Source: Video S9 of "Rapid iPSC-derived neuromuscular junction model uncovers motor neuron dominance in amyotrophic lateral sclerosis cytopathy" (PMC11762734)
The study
The authors make human neuromuscular junction cultures from frozen stocks of iPSC-derived motor neurons and skeletal myoblasts, and use them to model amyotrophic lateral sclerosis (ALS) by mixing SOD1-mutant and gene-corrected cells.

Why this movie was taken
It is a functional test of one coculture. Motor neurons carrying the ALS mutation SOD1 G85R were dissociated into small clumps and seeded on a layer of myotubes from the corrected, healthy isogenic line (SOD1 G85G), then cocultured for 7 days (day 12 after myoblast thawing). A companion movie shows corrected motor neurons on the same muscle. This is a single bright-field view without fluorescent markers; nothing in the two frames seen labels individual structures. It shows the culture before CaCl2, then after it (printed label "After CaCl2"). The methods give 25 mM final CaCl2, with about 30 s recorded before and 30–60 s after; the exact timing here and the scale are not given. Many frames are repeats.

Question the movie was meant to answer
Does the culture move before and after CaCl2, where, and with what timing?

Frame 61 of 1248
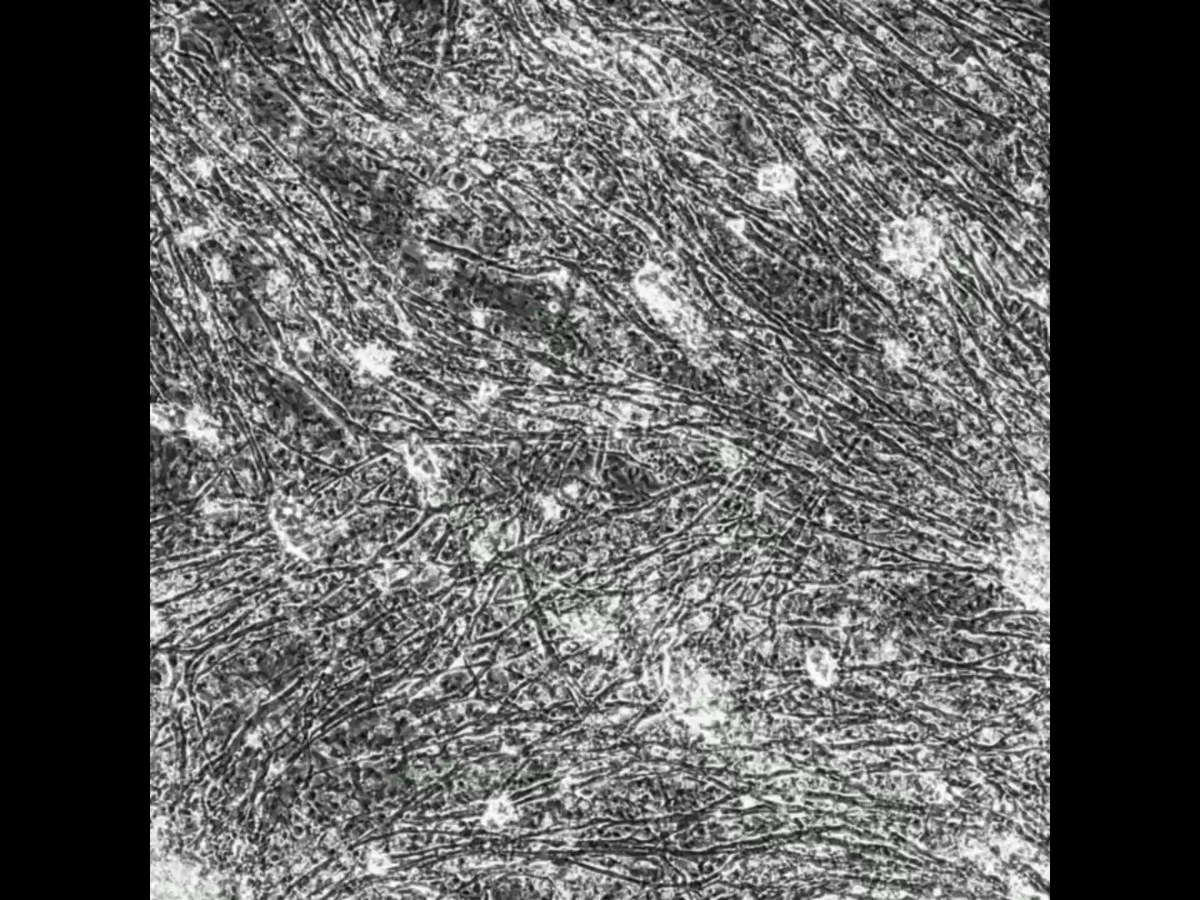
This coculture is a nerve–muscle circuit in which only the motor neurons carry SOD1 G85R, so a defect relative to the companion culture would point to the neurons. In a working junction, an action potential opens calcium channels in the axon terminal and calcium entry triggers acetylcholine release. Acetylcholine receptors then depolarise the myotube, which releases calcium from its sarcoplasmic reticulum and shortens. Raising external CaCl2 should increase calcium entry at terminals and so transmitter release. The test is not purely synaptic, because 25 mM calcium can also act directly on myotubes and alter membrane excitability in both cell types.

The culture is still untreated, with no "After CaCl2" label. The muscle has formed a dense sheet of long, mostly parallel fibres, consistent with fused myotubes, whose bundles change direction and meet near the middle of the sheet. The compact, bright, rounded masses scattered over it are probably motor neuron clumps, though some could be detached or dying cells. Fine processes crossing the muscle's grain may be neurites, but without markers they cannot be told from thin myotubes, and synapses cannot be identified. The sheet looks continuous, without obvious tearing or retraction; a single frame cannot show whether it is twitching.

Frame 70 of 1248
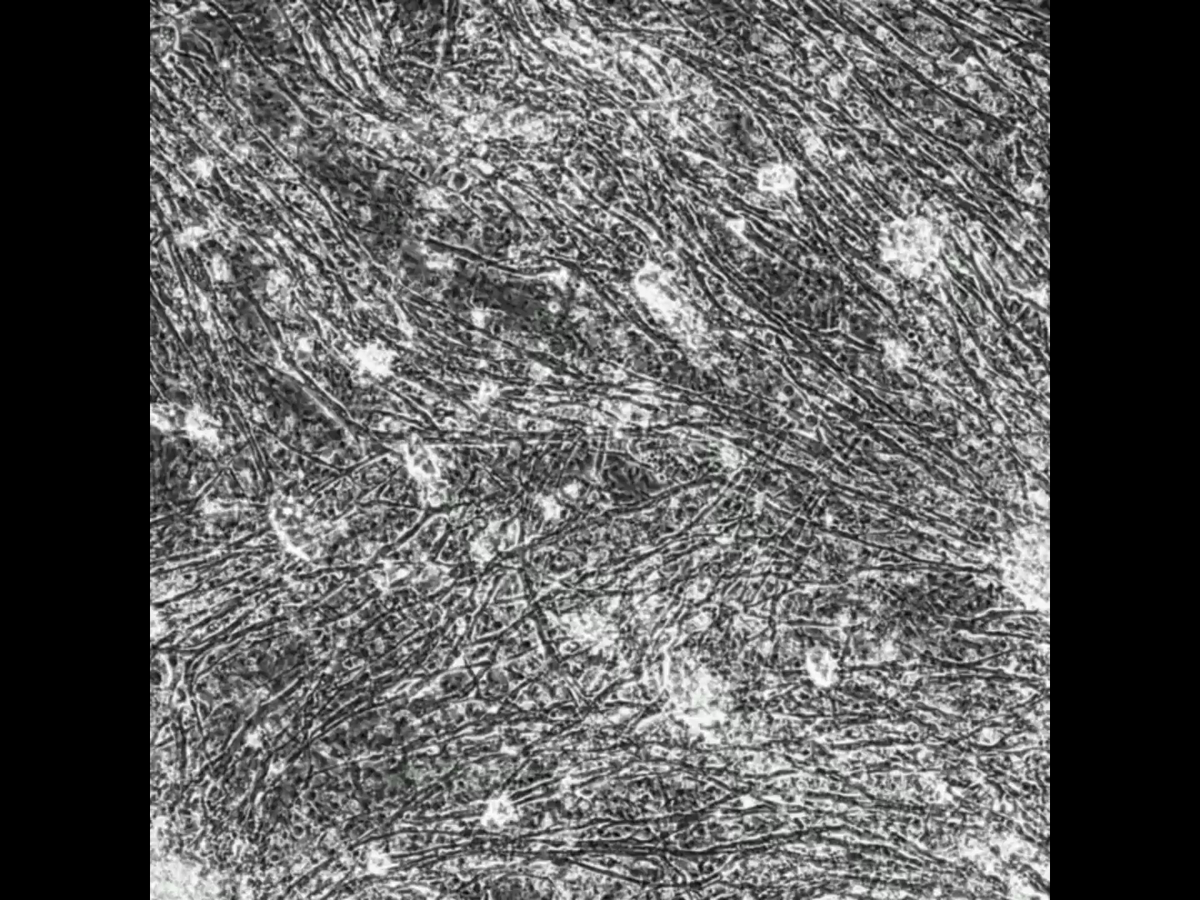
The untreated muscle stays at rest over this short interval: the myotubes keep their length and course, and neither the probable neuron clumps nor the fine processes crossing the fibres are visibly pulled. Even where the fibre bundles converge, beside the rounded masses, there is no shortening that would tug on neighbours.

No contraction is therefore visible before CaCl2 in these frames, but nine frames, some possibly repeats, are too few to call the culture quiescent, since spontaneous twitches can be intermittent. The stillness also does not locate a fault. The SOD1 G85R neurons may simply not be firing, their terminals may release too little acetylcholine to bring the myotubes to threshold, or the myotubes may not yet be able to contract visibly.

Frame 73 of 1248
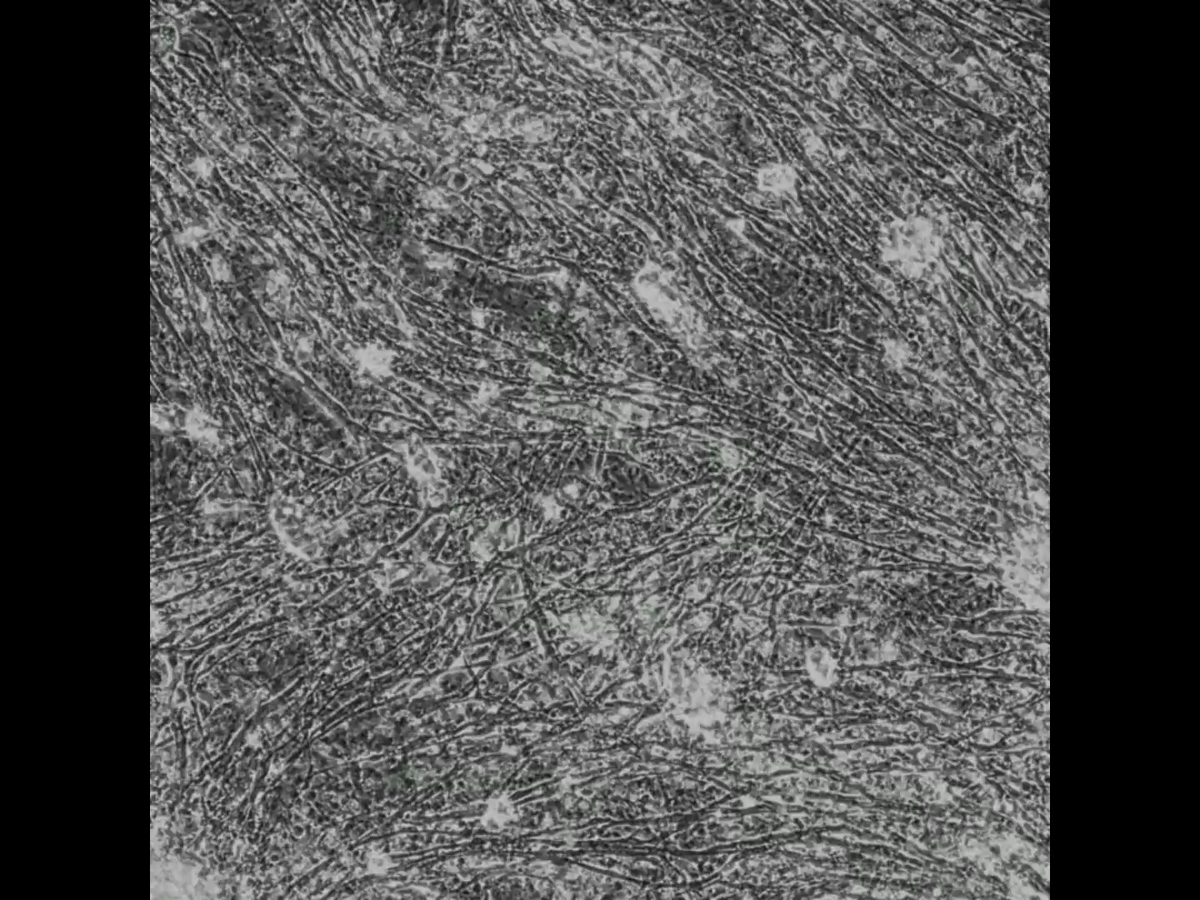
The muscle is still at rest: the myotubes keep their length, spacing and course, and the probable motor neuron clumps and the fine processes around them stay where they were. Even among the fibres running between the large clumps, nothing shortens or is tugged.

The whole culture darkens evenly, cells and clumps alike, which points to an exposure change or an editing fade rather than a cellular response. Contraction would displace fibres along their length, and swelling or cell death would alter outlines locally; neither is seen. There is still no "After CaCl2" label, so this cannot be read as an effect of calcium.

These three frames add almost nothing to the baseline, and they do not separate silent SOD1 G85R neurons from weak transmission or muscle that cannot yet contract. If the dimming is a fade, a cut may follow, so the delay between calcium addition and any later movement may not be measurable from the movie.

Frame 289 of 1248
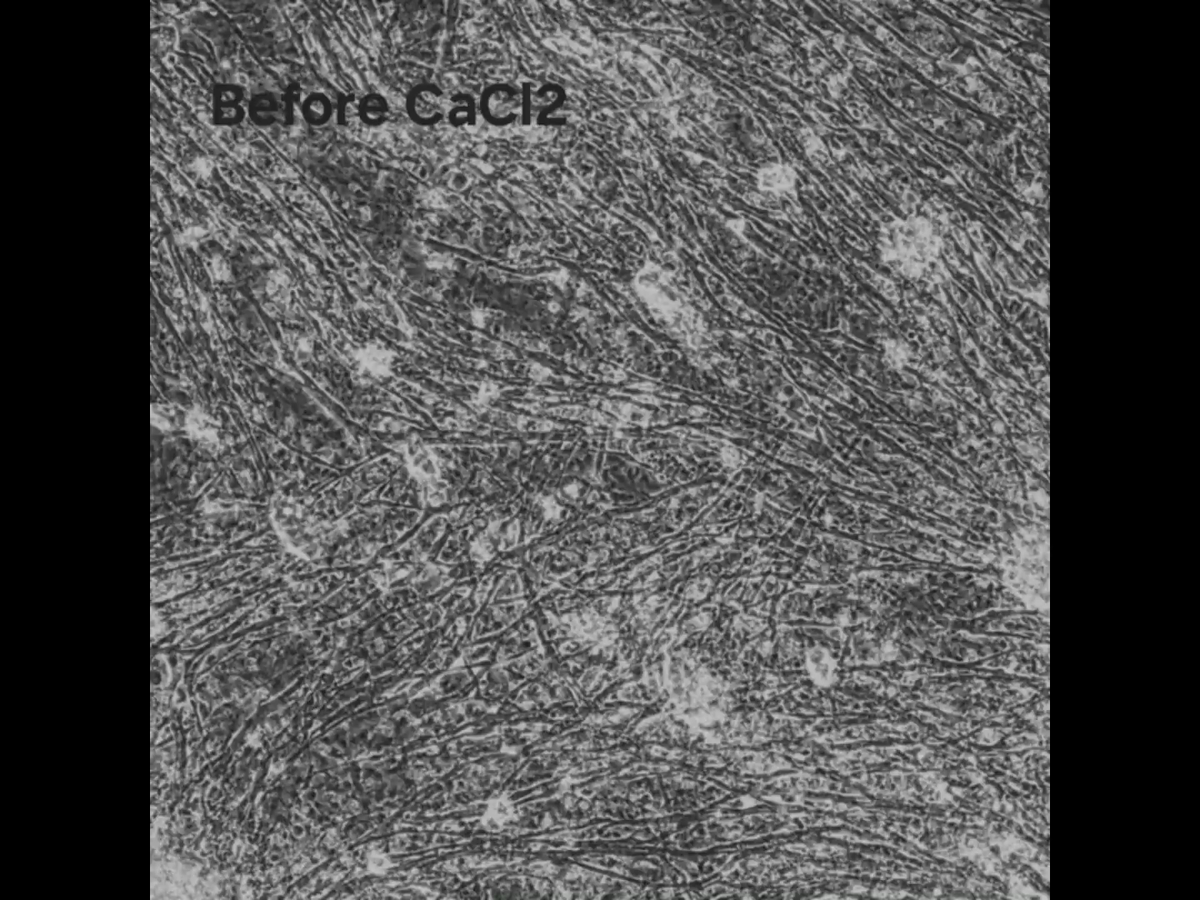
The muscle shows no contraction over this interval, and the "Before CaCl2" label now confirms that it is still untreated. The myotubes keep their length and course where the bundles converge and around the rounded masses, and the probable neuron clumps and fine processes keep their positions. Any displacement of the sheet stays below about one ten-thousandth of the field's width, far too little for a twitch.

Such complete rest adds less than 216 frames suggests. Most consecutive frames are almost identical, broken only by small, regular refreshes of the picture, which heavily compressed live footage of very still cells would give, though a held image cannot be excluded. If the footage is live, no myotube is being brought to threshold here. That could mean that the SOD1 G85R neurons are silent, that they release too little acetylcholine, or that the healthy myotubes are simply not stimulated in ordinary medium.

The even dimming continues under the label without any change in the cells, so it remains a change in the picture and not a cellular response.

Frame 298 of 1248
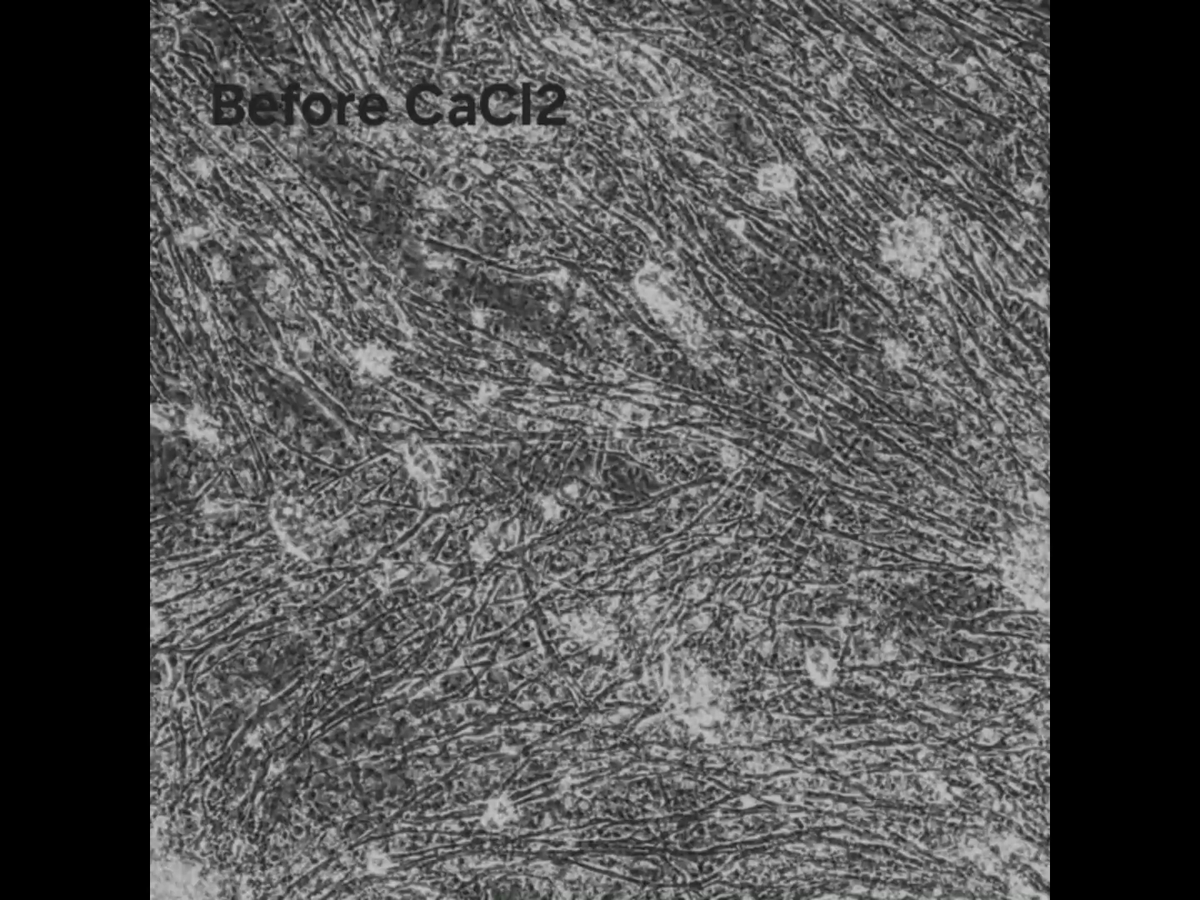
The muscle again shows no contraction, and it is still untreated under the "Before CaCl2" label. Myotubes beside the probable neuron clumps and where the bundles converge keep their length and course, and the fine processes crossing them are not pulled. A twitch would shift fibres along their length and drag neighbouring clumps, then relax. No such displacement and return appears here; a brief change in overall contrast affects the whole picture equally and moves nothing.

The stillness fits resting myotubes that are not being driven to threshold, but it does not show whether the SOD1 G85R neurons are silent, release too little acetylcholine, or contact muscle that cannot yet shorten. This short stretch adds little to the baseline.

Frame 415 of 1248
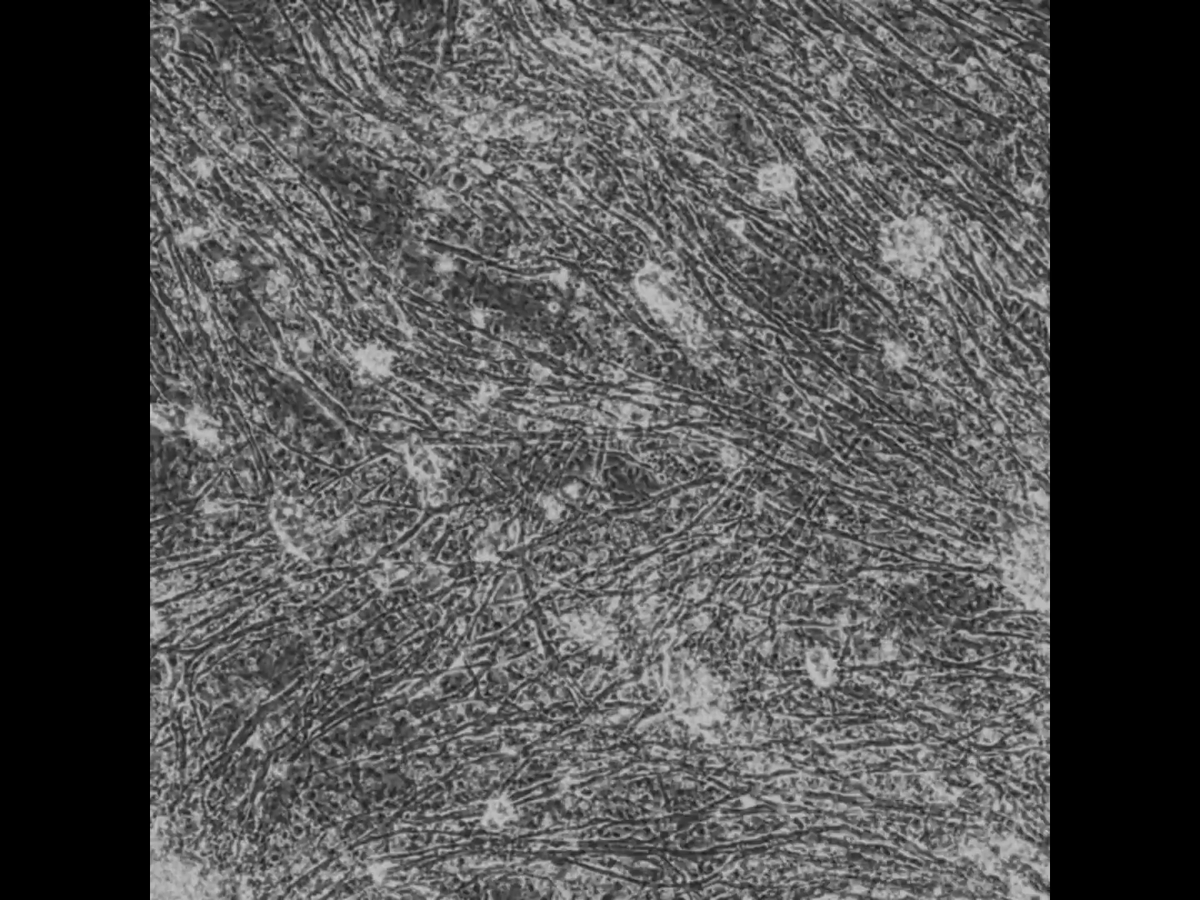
The muscle sheet shows no coordinated contraction. As the "Before CaCl2" label disappears, the myotubes keep their length and course, and the large probable neuron clumps and the fibres meeting beside them stay in place. With no "After CaCl2" label yet, this should still be the untreated culture.

The first disturbance comes at the very end, from the medium. The lower margin pales briefly at about frame 403, as a rippling fluid surface would do, and a few small rounded bodies among the fibres on the left flank then look shifted or rounder while adjacent myotubes do not move. Loose cells lifted by flow fit this better than a twitch, because the fibres should move most if they were the source of the force.

The ripple runs on from the preceding frames without any jump in the sheet, so the resting muscle just before it is probably live baseline footage: no sign that the SOD1 G85R neurons are firing hard enough to shorten the healthy myotubes.

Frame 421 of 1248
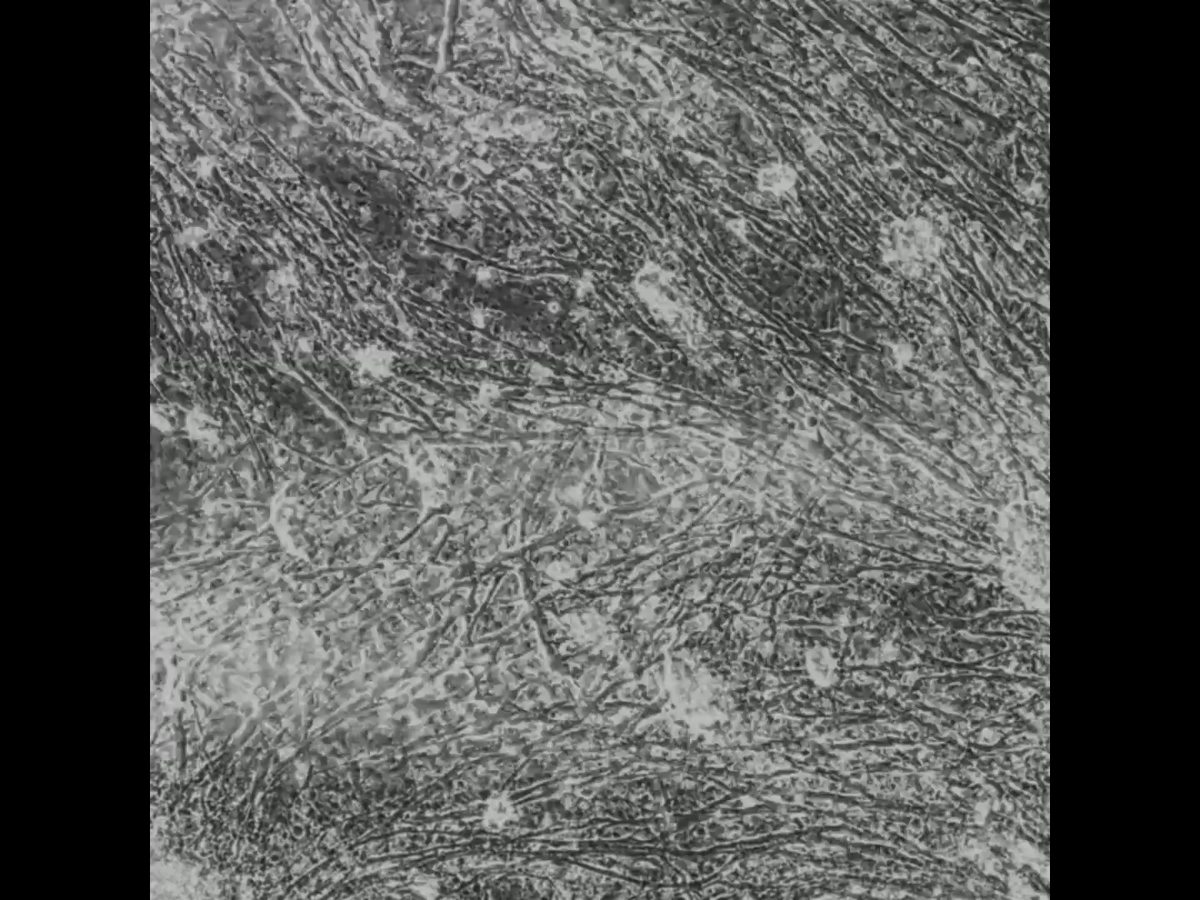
The muscle holds its resting length through what is probably a disturbance of the medium, perhaps the CaCl2 addition itself. A sweep of light briefly hides much of the culture in broad bands, as rippling fluid or stray light could do. When it clears, the myotubes and their meeting point are still in register, and contrast is lost only in patches.

The large probable neuron clumps also hold position, so they are attached to the sheet. Several small rounded bodies on its left flank and near the centre, however, appear displaced in roughly the same direction without the fibres beneath them, as loose or dying cells carried by flow would be.

If calcium has just entered, it may not yet have mixed down to the terminals. With no "After CaCl2" label and only a few frames, this is not evidence that the SOD1 G85R neurons failed to drive the muscle.

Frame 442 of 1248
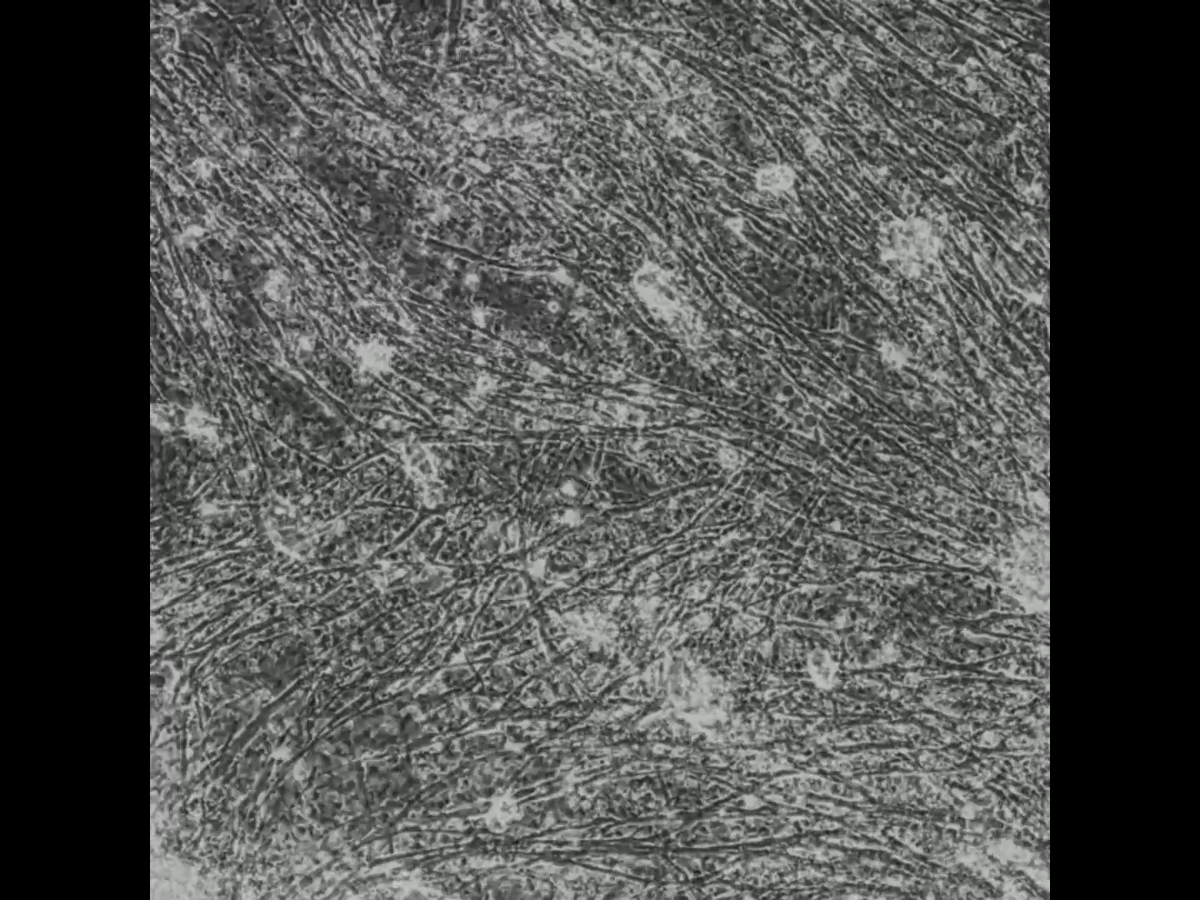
The muscle sheet begins to move as a whole for the first time. For the first fifteen frames the fibres lie on their baseline paths while contrast returns. From about frame 436, fibres in the lower half shift along their grain, and within six frames the left flank and upper sheet are moving too. The probable neuron clump on the left flank is carried toward the upper margin, the small clump near the lower margin is carried rightward, and the one on the lower right flank downward, each by up to about 0.4% of the field's width. Clumps move with the fibres around them, and different regions move in different directions, so neither stage drift nor loose cells in flow explains it.

Shortening of coupled myotubes is therefore the likeliest cause, starting low in the sheet and spreading. A pale ripple crosses the lower-left flank at the same moment, so part of the shift could be optical or a push from the fluid; persistence after the glare would argue for muscle.

Several small rounded bodies near the centre and upper left also sway back independently of the fibres and are probably loosely tethered cells.

This fits CaCl2 reaching the cells, but nothing separates transmitter release from the SOD1 G85R terminals, direct calcium action on the myotubes, and stretch from the flow.

